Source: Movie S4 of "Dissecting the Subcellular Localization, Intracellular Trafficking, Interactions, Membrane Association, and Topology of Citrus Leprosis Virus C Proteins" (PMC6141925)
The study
The authors express single proteins of citrus leprosis virus C, fused to fluorescent tags, in leaves of the plant Nicotiana benthamiana by infiltrating Agrobacterium, and examine by confocal microscopy where each protein is found and how it behaves in the cell. There is no virus infection in these leaves.

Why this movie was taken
It is a live recording of the viral putative movement protein (MP) together with a marker of the endoplasmic reticulum (ER). Green is MP fused at its C-terminus to eGFP; red is mCherry-HDEL, which labels the ER. It is a single merged panel of the cortical region of a leaf epidermal cell. According to the methods, frames were taken every 10 s, about 50 per movie (50 in this file, so about 8 min), and movies play at 8 frames per second. The scale bar is 7.5 µm. No clock is printed. The white arrowheads were added by the authors to point out a region of interest.

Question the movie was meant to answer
How does the MP signal behave over time, and how does it relate to the ER network?

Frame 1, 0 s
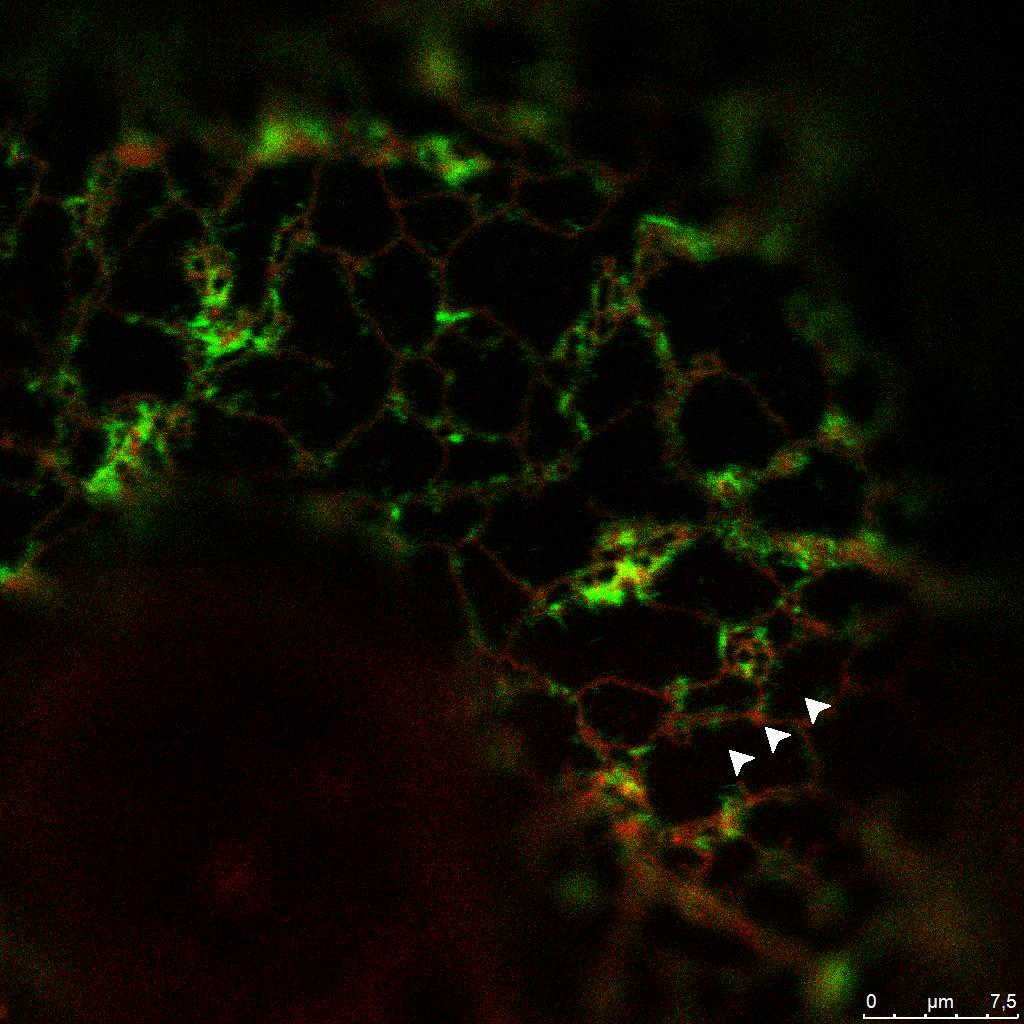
The system is the cortical cytoplasm of a leaf epidermal cell, a thin layer between plasma membrane and vacuole. Its ER forms tubules joined at three-way junctions; in plant cells, actin and myosin normally keep this network sliding, branching and fusing. mCherry-HDEL is retained in the ER lumen and so traces the network. MP is made here without infection. Viral movement proteins generally help carry viral genomes to plasmodesmata, the channels between cells, and many use the ER on the way. The movie tests whether MP is fixed in place or travels along this membrane.

At the start the ER is an open, intact polygonal mesh, so MP has not collapsed it in this region. MP is unevenly spread: it gathers in bright patches where tubules are closely meshed, and in short streaks along strands and at some junctions, while other tubules carry little. HDEL is under-recorded across most of the mesh in this first scan, so the apparent excess of MP over ER there is not biological. The two signals overlap only partly, often lying side by side. This would fit MP in discrete ER-membrane domains or on something next to the ER, and sequential imaging of moving membrane could add some offset. The arrowed strand is mostly HDEL-labelled, with little MP. A single frame cannot show whether MP moves.

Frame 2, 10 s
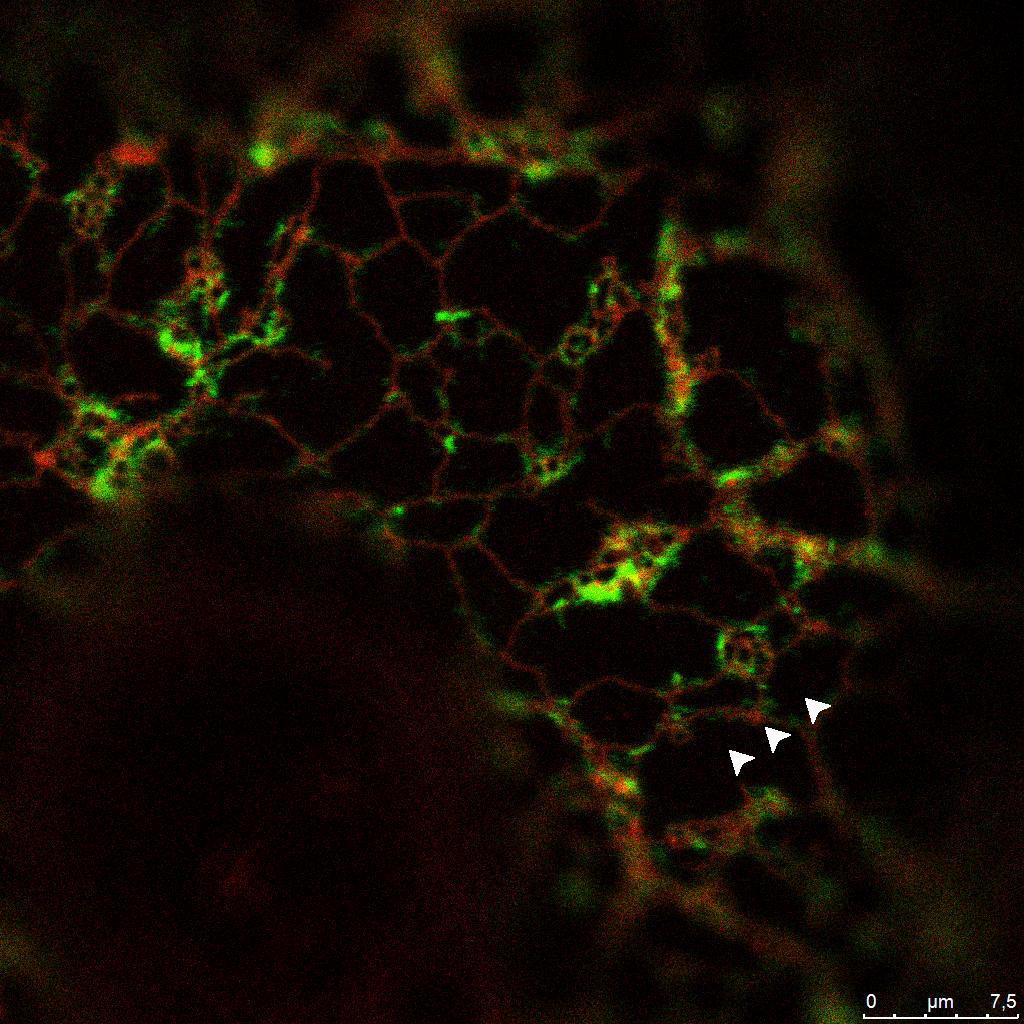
The ER is remodelling unevenly: much of the open mesh in the middle of the field keeps its tubules and junctions, while closely meshed ER changes shape within 10 s. The largest change is at the edge of the mesh, where a strand that carried scattered MP is now lined for about 10 µm by MP-rich ER, with about 40% more MP signal in that region; membrane has probably been pulled in from the border by actin–myosin. HDEL looks stronger over the whole upper mesh only because its detection was raised during the first scan.

The bright MP bar beside one central tubule and a spot at a nearby junction hardly move, which would fit local anchoring, perhaps where ER meets the plasma membrane, although neither frame shows what holds them. The bar still has little HDEL signal, so motion between channel scans is a poor explanation for its weak overlap.

In the dense patches, MP redistributes as the membrane does, forming new arcs and small loops; ER folding around organelles could also make the tiny rings now seen on one strand. Near the arrowheads, one MP-bearing patch has shifted and its adjoining tubule is gone from view. Ten-second spacing cannot show whether MP slid along the membrane or moved with it.

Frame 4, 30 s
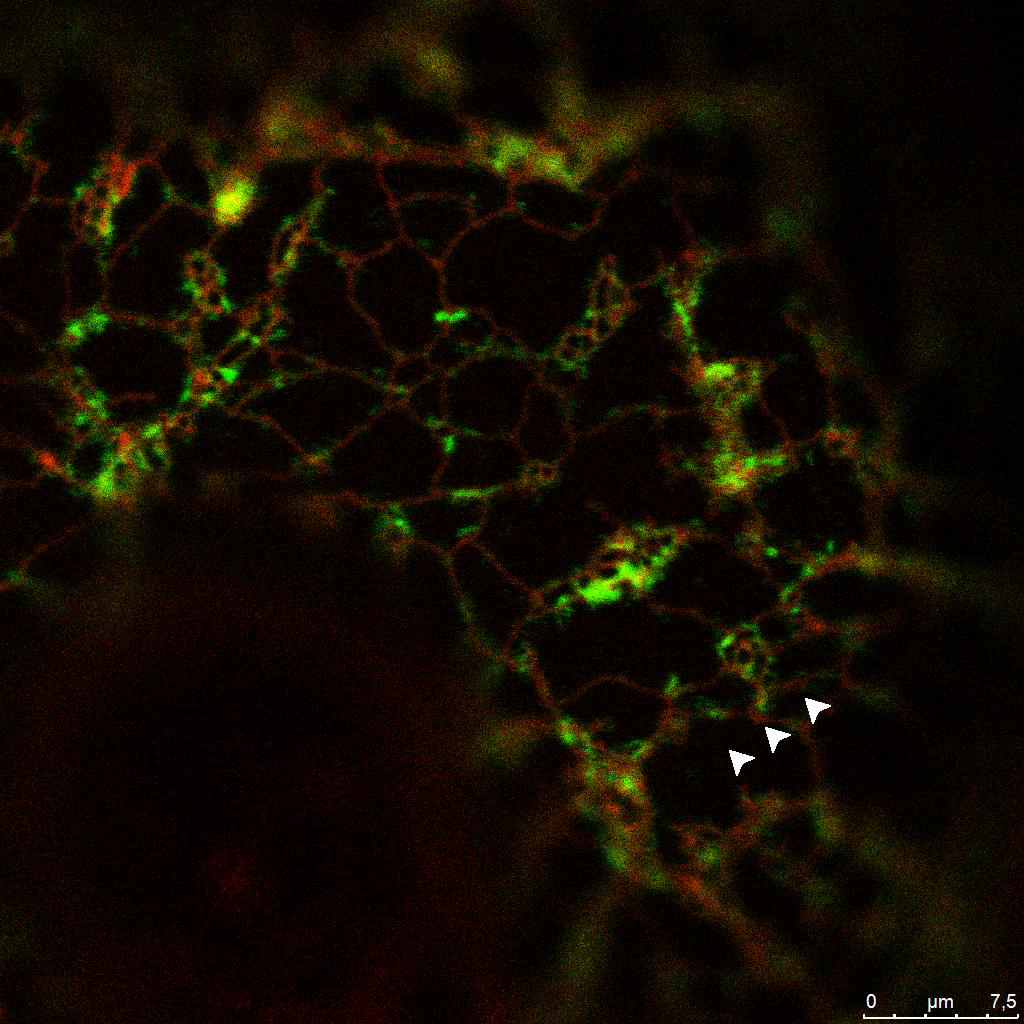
The cell is now carrying MP-rich ER along a thick strand at the edge of the mesh. MP and HDEL lay along much of this strand at first, then gathered into two clumps by 20 s; by 30 s, clumps lie farther along it, one at the lower junction. If these are the same clumps, they moved about 4–5 µm in 10 s, a plausible speed for actin–myosin transport. Because both labels shift together, MP is probably travelling with the membrane here.

Elsewhere the two separate. A small ring cluster in the central mesh keeps its HDEL outline but loses most of its MP, while an MP streak appears on a neighbouring tubule. MP may have slid along the membrane, though a change in focus or two unrelated pools could look similar.

The central bar, nearby junction spot and large dense patch have barely moved, strengthening the case for local anchoring. The arrowed area shows no clear MP transfer yet.

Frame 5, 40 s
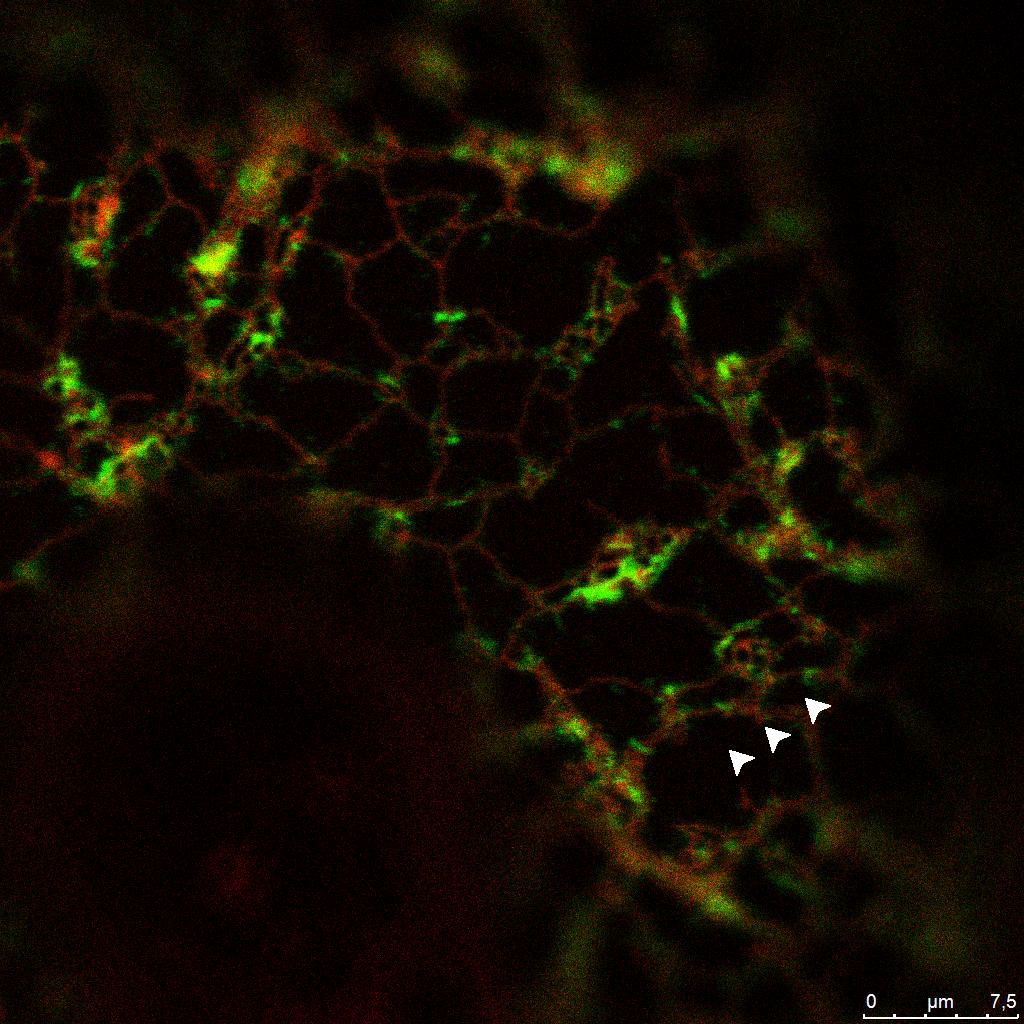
The cell is moving whole pieces of MP-rich ER through the cortex while the mesh between them holds still. A compact body with strong MP and HDEL leaves the mesh border and now sits about 3 µm inward, at the ring chain, with a broad, hazy strand carrying both labels behind it. If it is the same body, it moved at about 0.3 µm/s, well within the range of actin–myosin transport. The shared shift again favours MP riding with bulk ER, though the body could be an ER-wrapped organelle or aggregate.

Beside it, an MP wedge is gone and MP-rich loops lie nearby, so MP was redistributed as that membrane was reshaped. The dense column above the arrowed area has also loosened into an open mesh, with MP clumps displaced along its strands.

The central bar holds its place and the junction spot nearly so, while the MP streak seen at 30 s has thinned, suggesting a transient pool. The arrowed area still shows no clear MP transfer.

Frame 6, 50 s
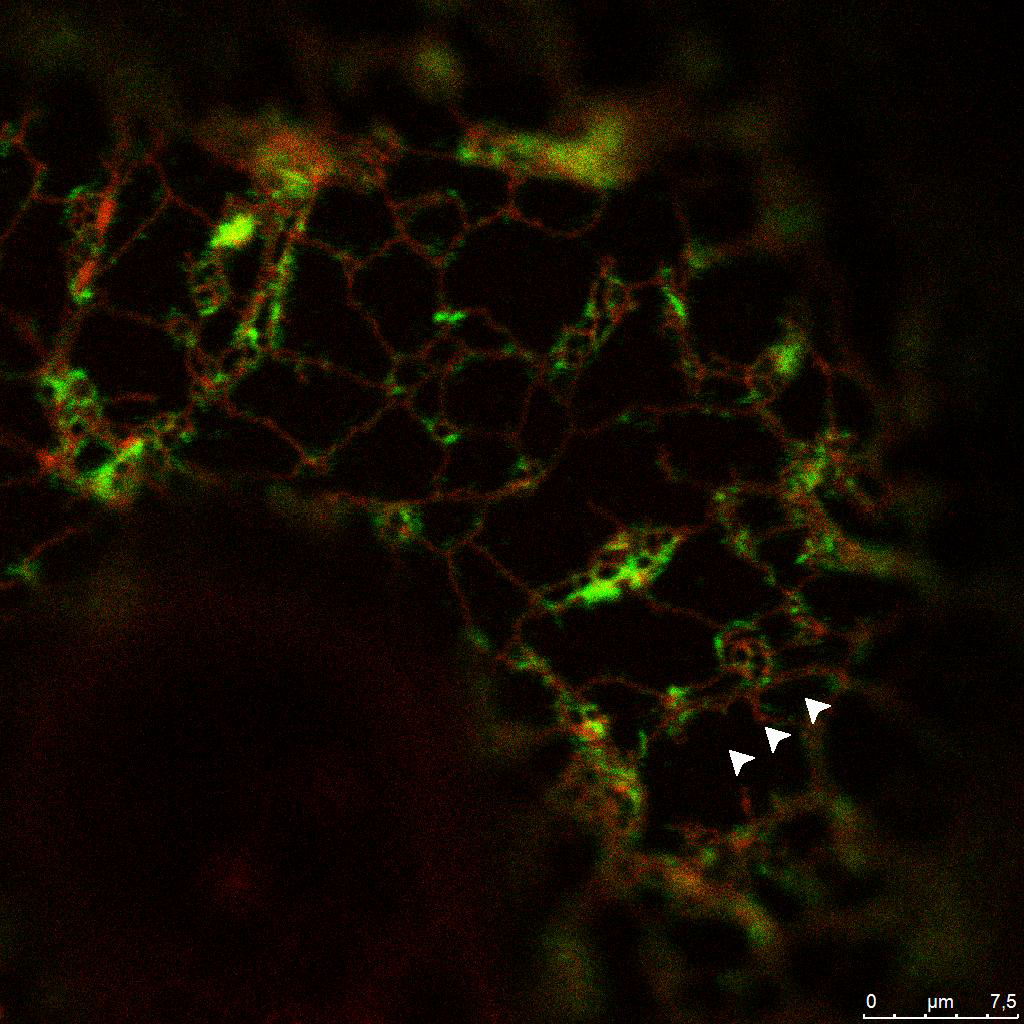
The cell's ER traffic is not one-way. The compact MP- and HDEL-rich body that had come inward is now about 1.6 µm back toward the mesh border, roughly half its earlier speed, and the hazy strand behind it has cleared. A reversal like this would fit switching between actin tracks or recoil of tethered membrane. A ladder of small MP-bearing rings now lies below it.

Beside the body, looped ER has been drawn into nearly parallel strands reaching the border, with MP along their flanks, so MP keeps to this membrane as it stretches. Nearby, HDEL now fills two spindle-shaped swellings with little MP, while MP caps the lower one. Lumenal content and MP can therefore separate even within connected ER, probably because MP occupies particular membrane domains.

The column above the arrowed area keeps opening. The central bar still holds, and the arrowed area shows only a short, mainly HDEL-labelled spur.

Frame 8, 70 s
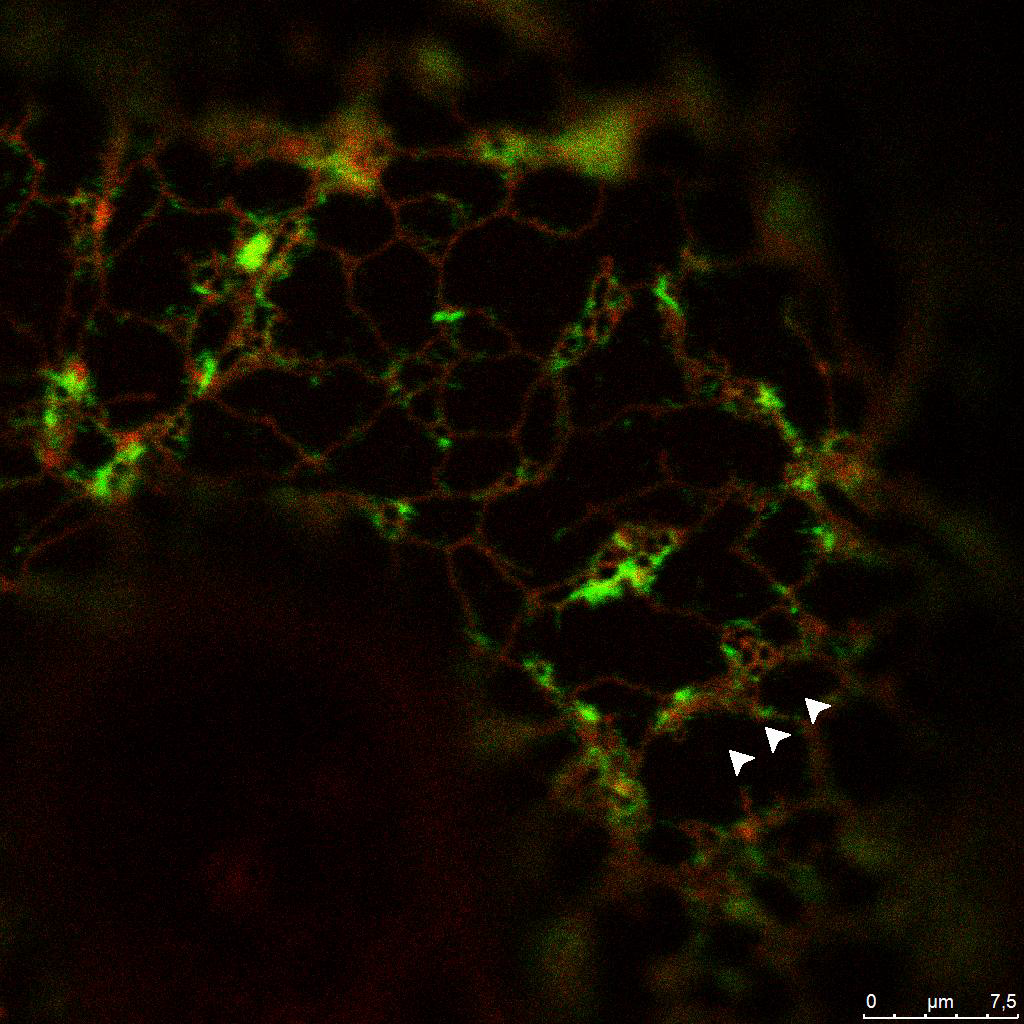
The cell is carrying ER cargo toward junctions where MP already collects. The lower HDEL-filled swelling, with MP at its front, travels along its strand: about 3.5 µm in the first 10 s, probably by actin–myosin pulling, then more slowly into the dense MP-rich patch below. The two labels travel side by side until 60 s, strengthening the case that MP occupies its own membrane domain, and partly overlap by 70 s as the swelling runs into the patch. The upper swelling stays put, so this pull is local.

The compact MP-rich body shifts about 1 µm sideways onto the neighbouring strand, then moves a similar distance inward along it, which favours track switching over simple recoil. The parallel ER strands there relax into small MP-edged loops, leaving an MP clump at the lower junction.

Elsewhere, a thin HDEL tubule now spans a previously open polygon with little MP, so new tubules need not carry it. The central bar and the junction spot both persist in place, so these small MP pools outlast the traffic beside them. MP has gathered on the strand bordering the arrowed area, without visibly crossing it.

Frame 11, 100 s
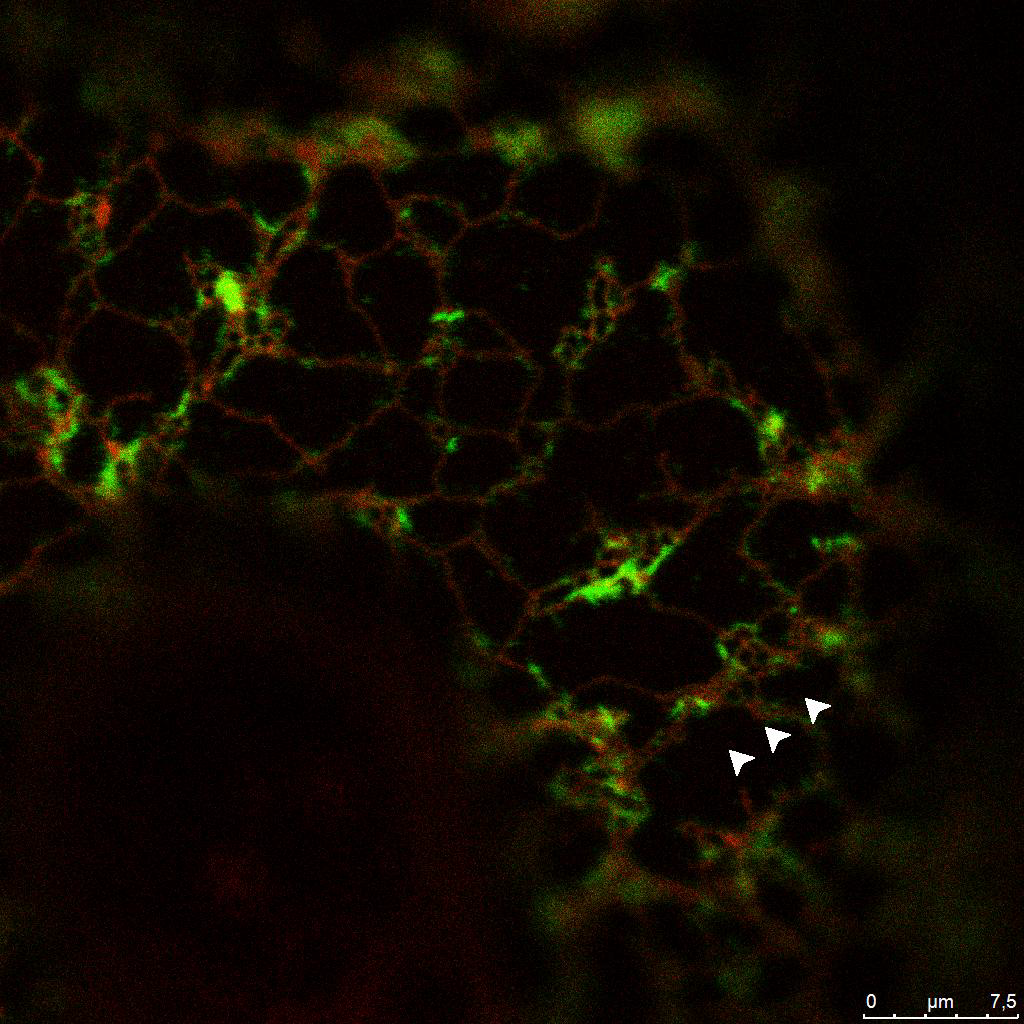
The cell is bringing its moving ER cargo to rest while strands around it are pulled tight. The compact MP- and HDEL-rich body slides about 1.7 µm further inward by 80 s, then less than 0.5 µm in each following 10 s, settling as the ladder below it condenses into a ring cluster. It may have been released from its actin track or caught on that membrane.

The MP clump at the lower junction becomes, by 80 s, a thin streak about 2 µm away, past the junction toward the dense patch, and then stays there. The junction itself shifts far less, so MP may have slid along the membrane, although local remodelling could also carry it through.

The large dense patch keeps its core, but its rings flatten and MP extends along a strand now thicker and straighter toward the mesh edge. Only part of this patch therefore seems anchored, qualifying the earlier notes. The central bar still holds, and no MP visibly crosses the arrowed area.

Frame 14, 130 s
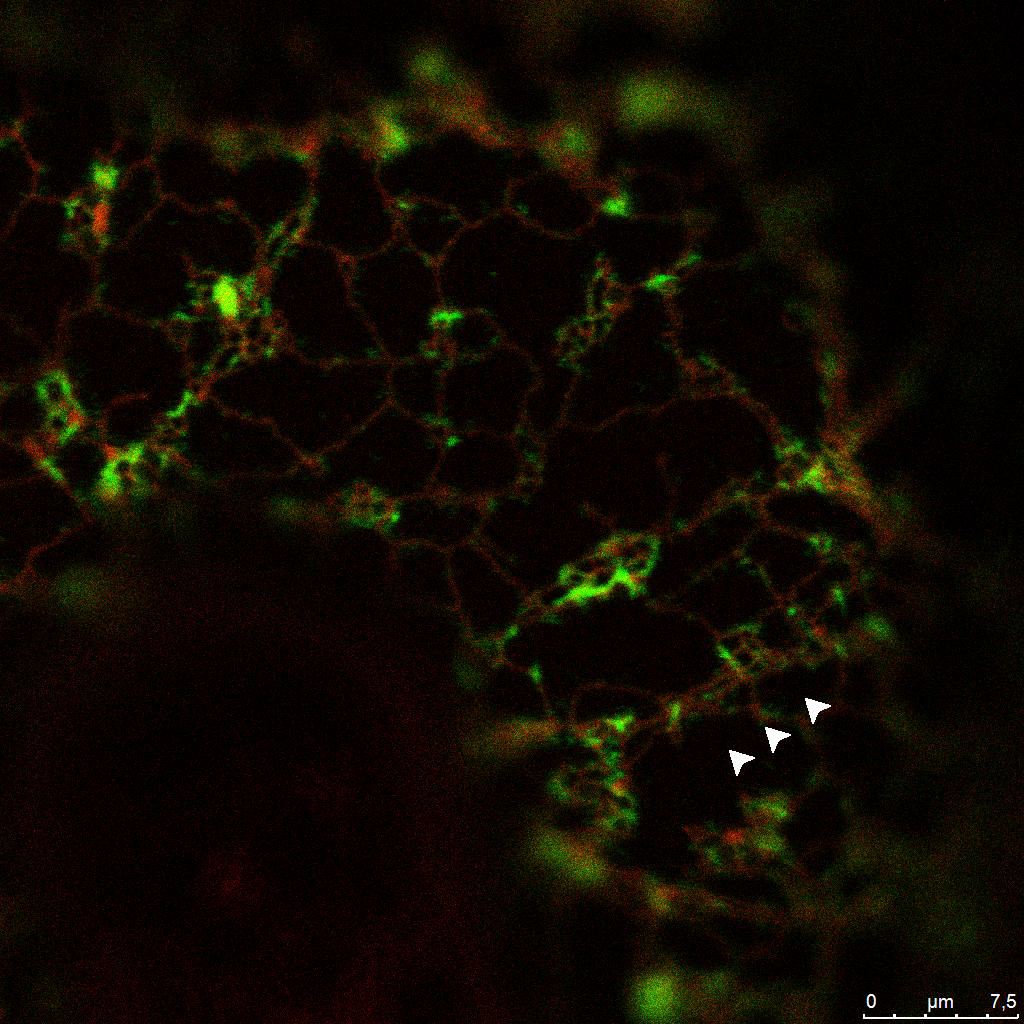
The cell is delivering MP-rich bodies from its deeper cytoplasm into the cortical mesh, where they stop at existing ER. At the mesh border, a ring of MP and HDEL about 1.5 µm across comes into focus by 110 s, travels about 2 µm in the next 10 s and a further 1.6 µm by 130 s, compacting as it reaches a tubule junction. Meanwhile a second MP clump moves about 2 µm inward and halts beside an HDEL-rich swelling, the two labels staying separate. Steady travel at about 0.2 µm/s followed by arrest fits actin–myosin transport and then capture by the mesh, though neither motor nor tether is visible. The ring could be curled ER or ER wrapped around an organelle.

The large dense patch stays stretched until 120 s, then its flattened rings reopen by 130 s, with MP bordering them and its extension along the strand withdrawn. Released tension probably lets this ER relax around its held core.

The central bar still holds, and no MP visibly crosses the arrowed area.

